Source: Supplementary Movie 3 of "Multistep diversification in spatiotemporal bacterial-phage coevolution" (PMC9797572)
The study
The authors inoculate motile E. coli MG1655 together with the lytic phage T7 at the centre of large soft-agar (swimming) plates, follow them by time-lapse imaging for days, and then test and sequence bacteria and phage isolated from the plates.

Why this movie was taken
It is the no-phage control. Concentrated MG1655 carrying a YFP and kanamycin-resistance plasmid, with no T7, was placed at the centre of four replicate plates (2 x 2 layout; each dish 14 cm across, 70 ml of 0.3% agar in LB with kanamycin, 30 °C, under a heated glass lid). Imaging is dark-field in greyscale, not fluorescence; brighter pixels mean more bacterial growth. The first image was subtracted from all later ones to reduce background. One image every 10 min for about 33 h, at constant intervals; elapsed hours are printed at the bottom. The bar under the clock shows time progress and is not a scale bar.

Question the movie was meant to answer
How do the bacteria alone grow and spread on these plates, and how does brightness at each place change over time?

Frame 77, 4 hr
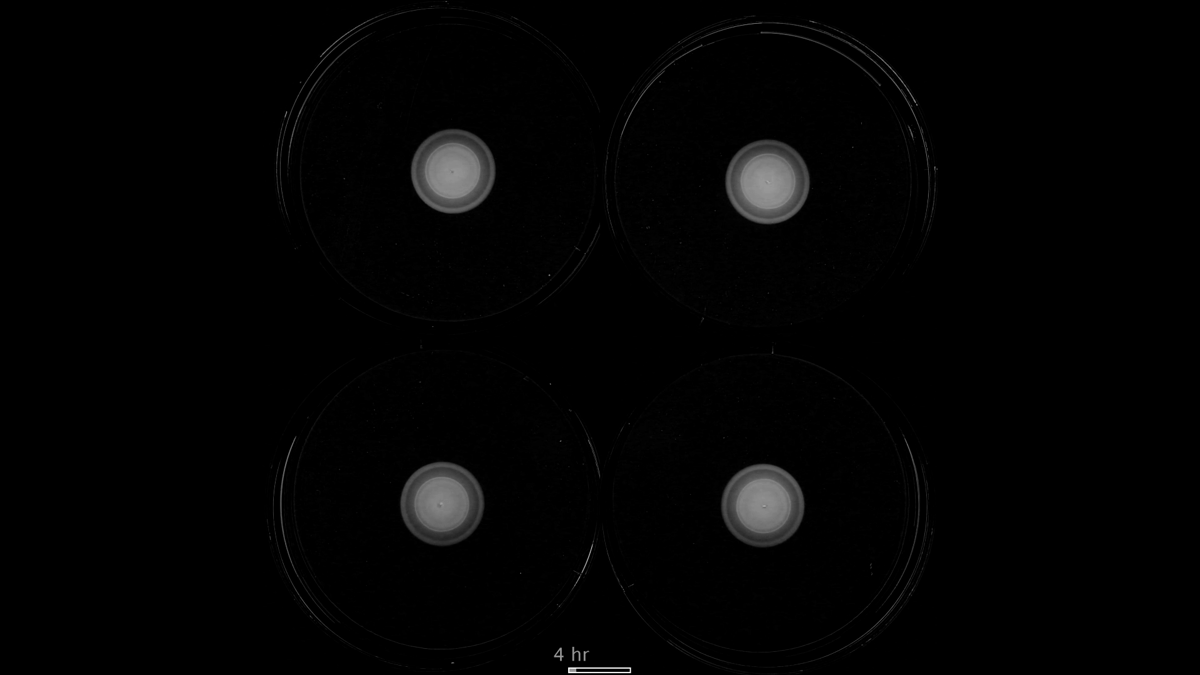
Each plate holds motile E. coli in dilute agar, whose water-filled pores let flagellated cells swim through the gel. The cells divide on the amino acids in LB, and by eating attractants such as serine and aspartate they create the gradients they then follow. Known work shows that this produces travelling bands that advance at constant speed (PMC12873837): chemotactic cells at the front pioneer fresh medium, while those left behind grow and fill it in. Brightness here reports light scattered by bacterial mass, not YFP. With no T7 present, the plates probe how growth and migration alone set density over space and time, the baseline for judging any phage-made clearing.

By 4 hr all four populations have expanded from a small inoculum spot to a nearly circular colony spanning about a quarter of the dish. The cells spread from the first hour without a visible lag. A band of them moves out ahead by about 1.5 hr, and a dense central disc follows from about 2.5 hr. Both edges move outward, so they probably mark successive chemotactic fronts that deplete different attractants. The symmetry suggests equal swimming in all directions through even medium, and the close match between replicates suggests the process is reproducible. Between the disc and the leading band lies a sparser zone, and the agar beyond shows no detectable growth, so most of its nutrient is presumably still unused. The young colonies keep brightening throughout; no clearing appears.

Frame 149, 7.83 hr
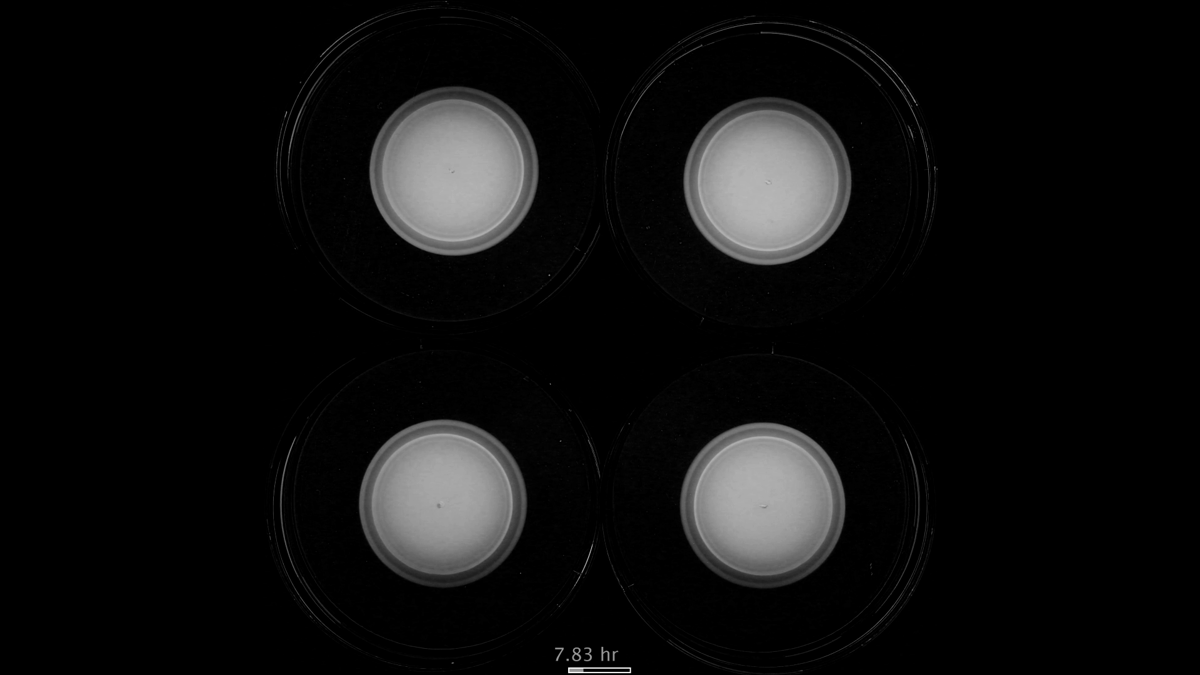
Both fronts travel outward together, as two successive waves of cells swimming and dividing into fresh medium. In every plate the leading edge doubles its radius, so the colony now spans about half the dish. It advances steadily, at roughly 5 mm per hour by the dish width, as expected if front cells keep meeting the same unused medium. The inner front keeps pace a nearly fixed distance behind, so the sparse zone hardly changes width. Agar crossed by the leading band dims by roughly 15% before the second wave arrives, so part of that band probably swims on rather than settling.

The inner front also gathers into a sharp, dense ring, clear from about 5 hr. Its cells probably follow a second attractant left by the leaders; in classic swim-plate work the outer ring follows serine and the inner aspartate. A growth burst or an oxygen effect could also contribute, and scattered light cannot separate these. Behind the ring the cells left in place keep adding biomass: the centre brightens by about a third, mostly before 6 hr, then begins to level, while younger zones catch up. There is no sign of clearing.

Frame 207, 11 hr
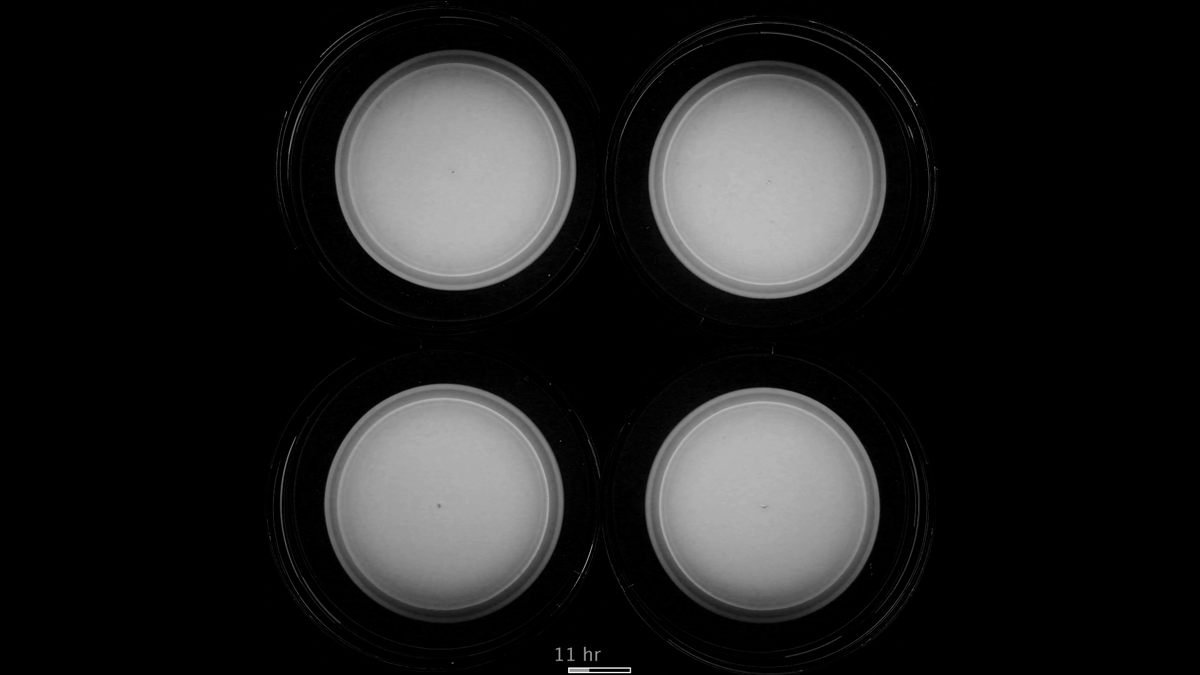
The populations keep invading at constant speed, as expected if the front is fed by the fresh medium just ahead of it and not by the large mass of cells behind. In all four plates the leading edge moves about 5 mm per hour, essentially unchanged from before, and the colony now spans roughly three-quarters of the dish. The front shows no slowing, so the chemotactic cells have not yet felt the wall or a shortage ahead.

The inner ring stays sharp and trails by about 6 mm, so each spot receives the second wave a little over an hour after the first. This fixed lag suggests that cells left by the leaders may need a set time to exhaust one resource and turn to another.

Behind the ring, growth continues in proportion to how recently the cells arrived. The older core has levelled into a plateau and barely brightens, so its cells are probably nearing stationary phase, limited by nutrients or oxygen. Between core and ring lies a graded belt, a few centimetres wide, that is still filling; after the leaders arrive a spot needs roughly 3.5 to 7.5 hours to come close to its final brightness. The ring is therefore only a local crest, no denser in scattered light than the old core behind it. Scattering cannot reveal whether settled cells still swim. No clearing appears.

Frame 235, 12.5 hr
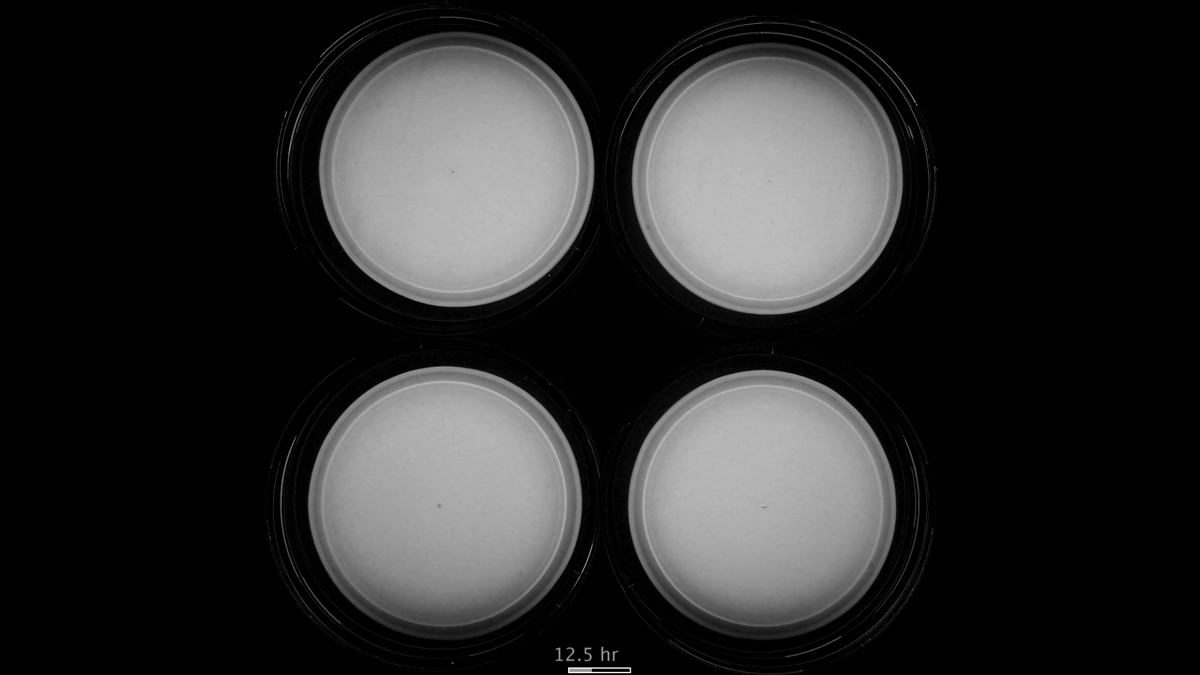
The inner ring behaves at least partly like a travelling pack of cells rather than growth that stays where it forms. Agar that held the ring at 11 hr dims by roughly 6% as the crest moves on, then recovers within about an hour, and by 12.5 hr it is about as bright as the ring was, or brighter on the dimly lit sides. A growth burst alone would leave its biomass in place without a dip, so the brief loss favours some cells gathering and moving on, probably up a gradient they make themselves, while the cells left behind go on dividing. Cells that shrink or scatter less as they leave fast growth could also cause the dip.

Both waves keep their pace in all four plates. The leading edge still gains about 5 mm per hour and spans roughly 85% of the dish, with the ring still about 6 mm behind. The front remains sharp and circular, but the colonies sit slightly off-centre, so the unused margin ahead ranges from a few millimetres or less on the nearest sides to nearly a centimetre on the farthest. The older interior barely changes, consistent with cells near their growth limit; its dimmer margins at the outer sides of the array probably reflect uneven lighting together with younger growth. No clearing appears.

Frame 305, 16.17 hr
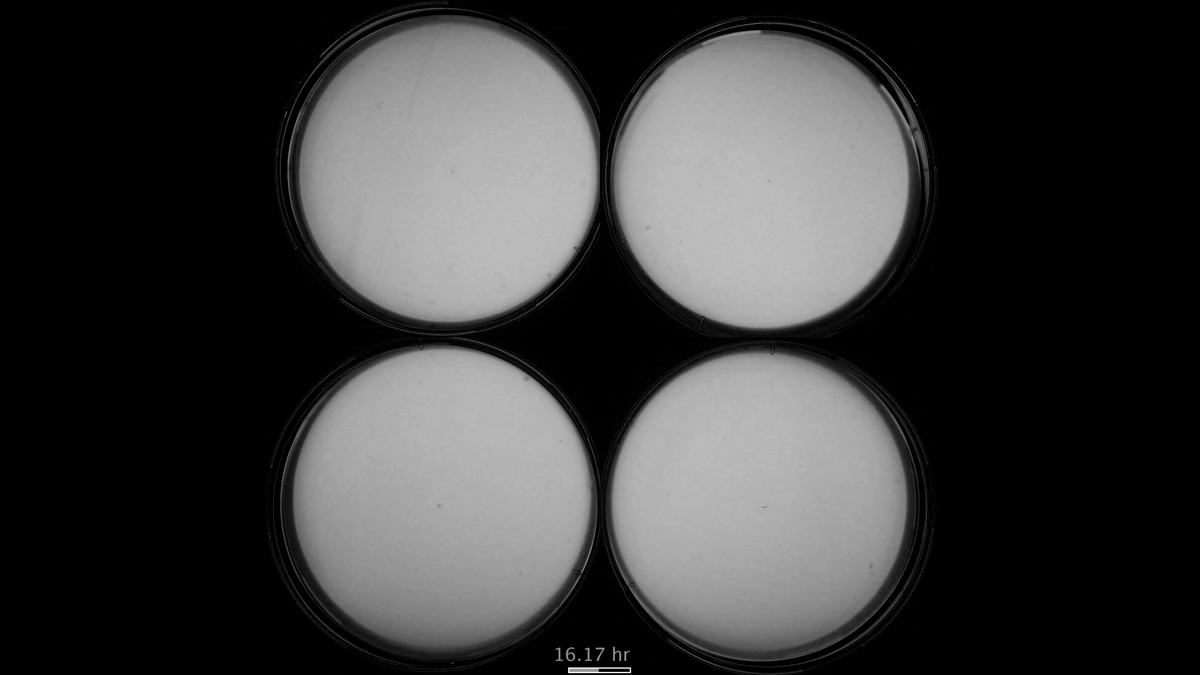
The bacteria have run out of new territory: their front has reached the wall all round, and expansion gives way to filling in. The leading edge meets the wall first at about 13 hr, on the nearest side of one off-centre colony, and last at about 14.5 to 15 hr on the farthest sides. It keeps its speed until contact, so the cells show no sign of sensing the boundary in advance.

The ring keeps travelling after the leaders stop, closes the gap, and disappears at the edge by about 15.5 hr. The second wave therefore does not need a moving front ahead of it; its cells probably follow the resource still left in that outer zone. It neither returns inward nor leaves a visible bright line, as expected if the gradient vanishes once that resource is used up and the cells disperse.

The sparse zone fills in as the colony's margin grows. Toward the middle of the array it is close to its final level, but on the outer sides, where the cells also look dimmer through lighting, the youngest margin still lags behind the interior. A strip a few millimetres wide against the wall has only begun to brighten. Growth is probably approaching its nutrient or oxygen limit in the interior, but not yet at the rim. No clearing appears.

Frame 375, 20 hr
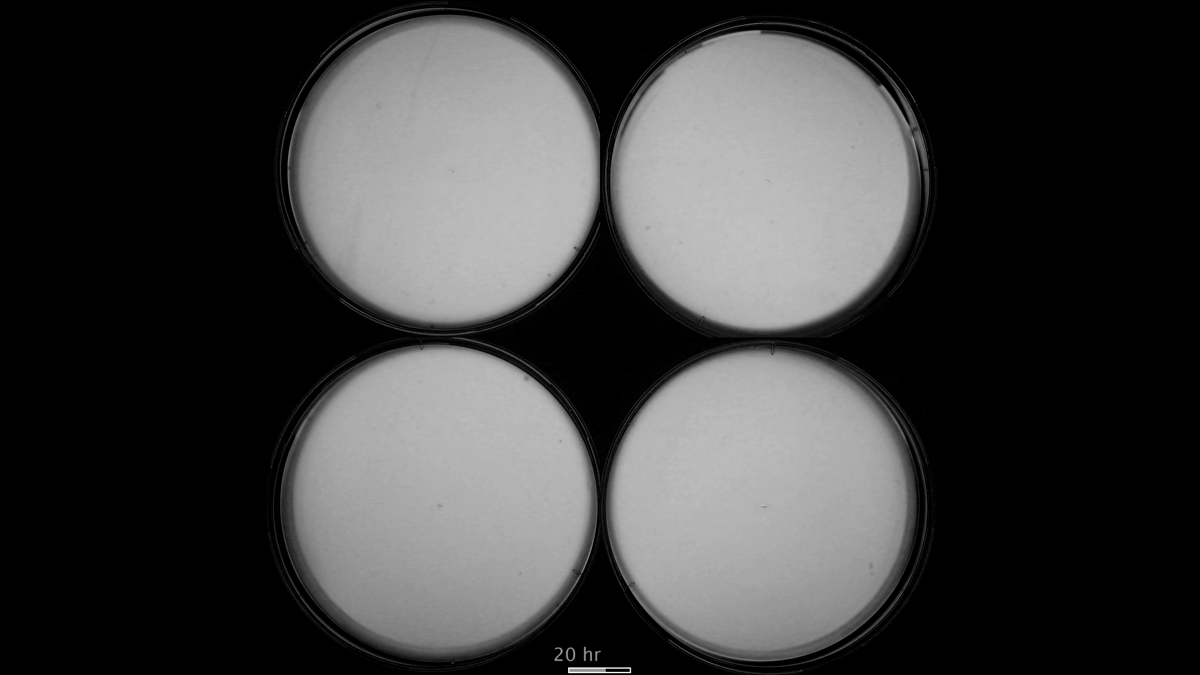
The four populations have almost stopped adding biomass across most of each plate, as expected when cells enter stationary phase from the old centre outward. Over nearly four hours the core brightens by about 1% or less, while the youngest growth near the rim still gains, by 10 to 20% on the outer sides of the array. Places colonised hours apart thus draw closer to a common scattering level. That fits a yield limit set by the medium and oxygen supply rather than by time since arrival, although dense lawns may scatter so strongly that real differences are hidden. The remaining shading toward the outer sides probably comes mainly from uneven lighting. Individual cells may still be swimming or turning over, which scattered light cannot show.

The main change is at the wall, where a dim strip a few millimetres wide brightens by roughly 35 to 50%, mostly on the outer sides of the array and without a clear moving front. Late growth there, on leftover nutrient or with better oxygen at the gel edge, is probable, but uneven edge lighting makes its size uncertain. No new ring forms and no clearing appears: without T7, dense lawns persist without visible mass lysis.

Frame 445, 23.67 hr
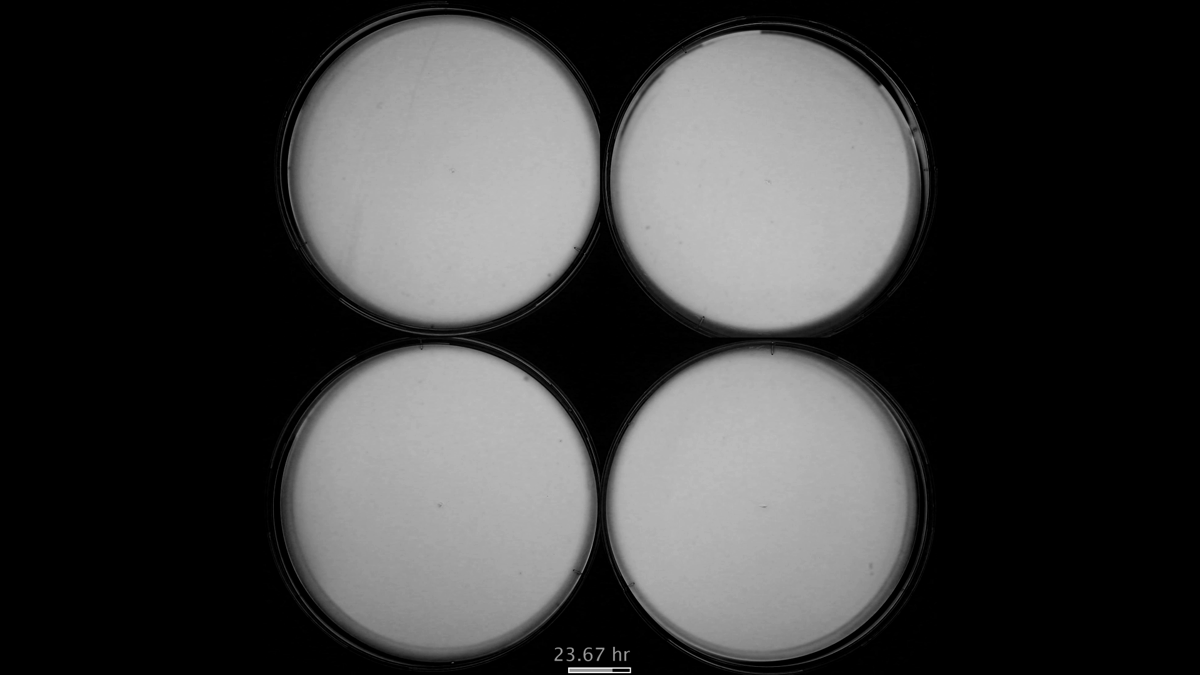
The four lawns have essentially plateaued, which fits populations in stationary phase that now neither spread nor accumulate much mass. Between 20 and 23.67 hr their interiors stay even and brighten at most very slightly, with no new ring or cleared patch. Some cells may still divide, swim or die, but any gains and losses nearly balance in scattered light.

The dim strip along the outer walls keeps filling in, slowly and without a moving front. This supports weak late growth there, probably on leftover nutrient or with better oxygen. Lighting that is uneven but constant could make the strip dim, yet would not by itself make it brighten, although gradual changes in the gel edge or its moisture could contribute. Without T7, these dense lawns have now held for about seven hours with no visible collapse.

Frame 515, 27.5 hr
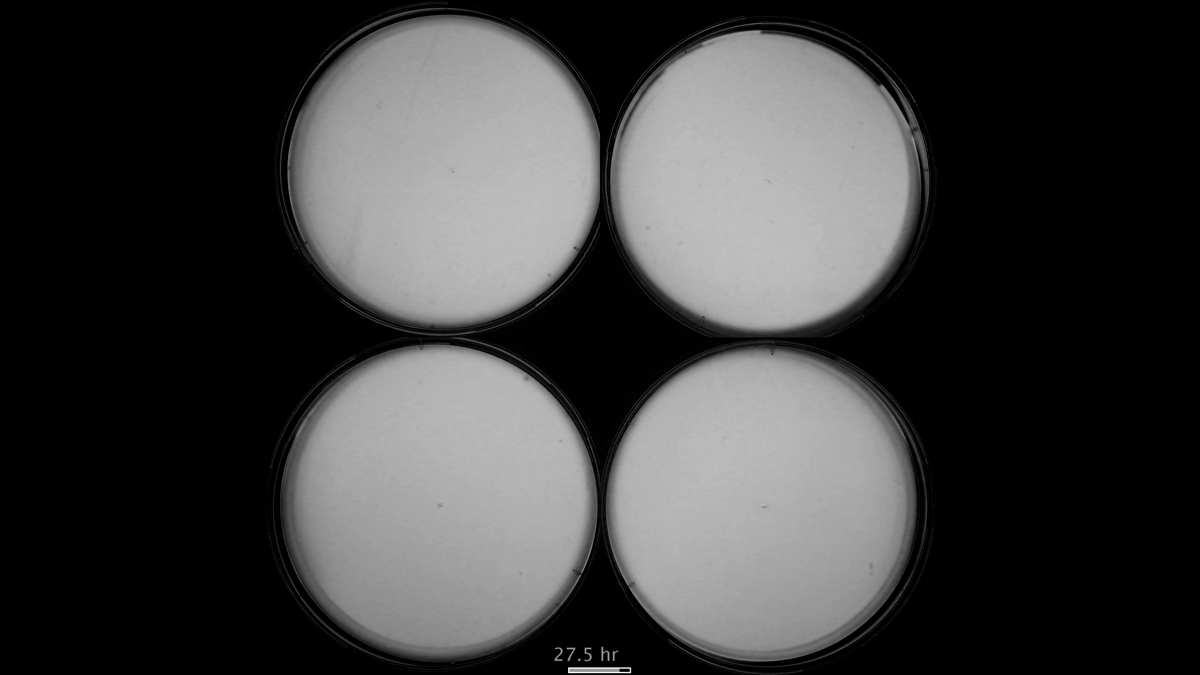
The four populations hold in stationary phase, with no visible spread and no net gain in biomass over nearly four hours. The lawns stay even from the inoculation point to near the wall, and their scattering changes too little to count as growth or loss. Any slight dimming of the interiors is small enough to come from lamp or gel drift, or from starved cells shrinking, which is known to happen in stationary *E. coli*.

The dim strip at the outer walls also barely changes, so the late growth inferred there has probably slowed as the last usable nutrient runs out. That it stays dimmer than the interior suggests that lighting accounts for part of the contrast.

Cells may still be dying and recycling nutrients from one another, but not enough to thin the lawn. Without T7, dense growth has now persisted for about eleven hours after the plates filled, with no clearing.

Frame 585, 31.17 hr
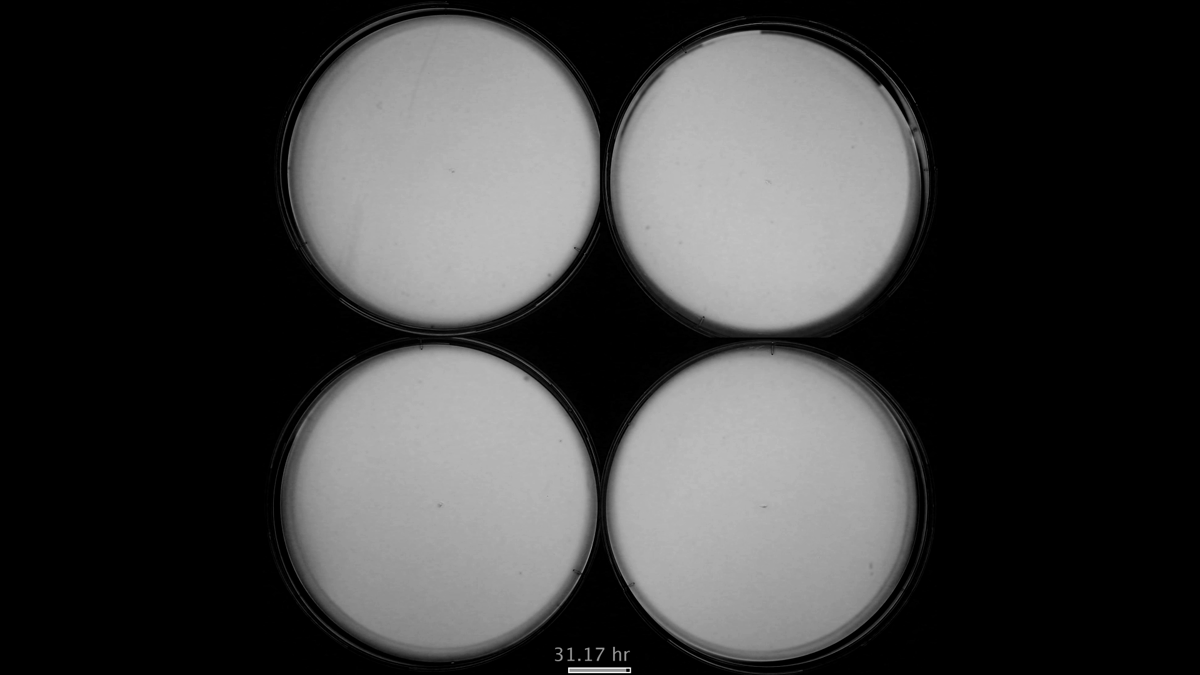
The four populations stay in stationary phase, with no visible change in their extent or density between 27.5 and 31.17 hr. The lawns remain even from the inoculation point outward, and their scattering varies no more than the background flicker, so the possible slight dimming noted before does not develop into a loss of biomass. The dim strip at the outer walls also holds steady, which supports the view that late growth there has ended and that lighting or gel shape accounts for much of the remaining contrast.

Stable scattering shows that bacterial mass persists, not that every cell is alive, because starved or dead cells that stay intact still scatter light. The lawns have now lasted more than fifteen hours after filling the plates, with no clearing. Starvation alone therefore causes no visible mass lysis on this timescale, so a clearing of this lawn on a plate with T7 would need another cause, most likely phage lysis.

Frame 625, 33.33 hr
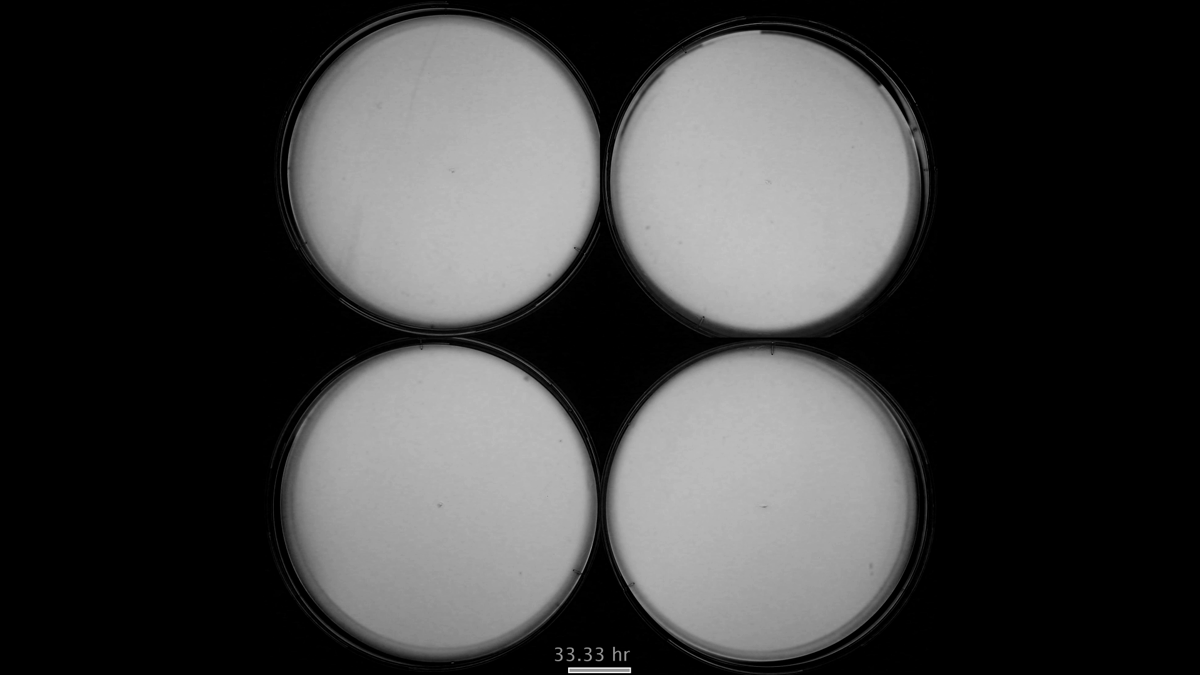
The four populations end the movie in stationary phase, with no visible growth, spread or loss over the last two hours. Their lawns keep the same pattern from the inoculation point outward, the dim strip at the outer walls holds, and brightness varies only within the flicker between images. Starved *E. coli* are known to slow their metabolism and keep their envelopes intact, which probably explains why the mass persists. Some cells may still die and feed others, and a dense lawn scatters light so strongly that small losses could go unseen.

The full baseline is thus about 13 to 15 hours of steady invasion by two chemotactic waves, filling in that takes until about 20 hr near the rim and a little longer at the wall itself, and then a plateau lasting to the end. Every spot brightens as the leading band passes, dims a little behind it, brightens again with the ring, dips slightly, and then climbs for several hours to a level it keeps. Without T7, no plate shows a cleared zone.

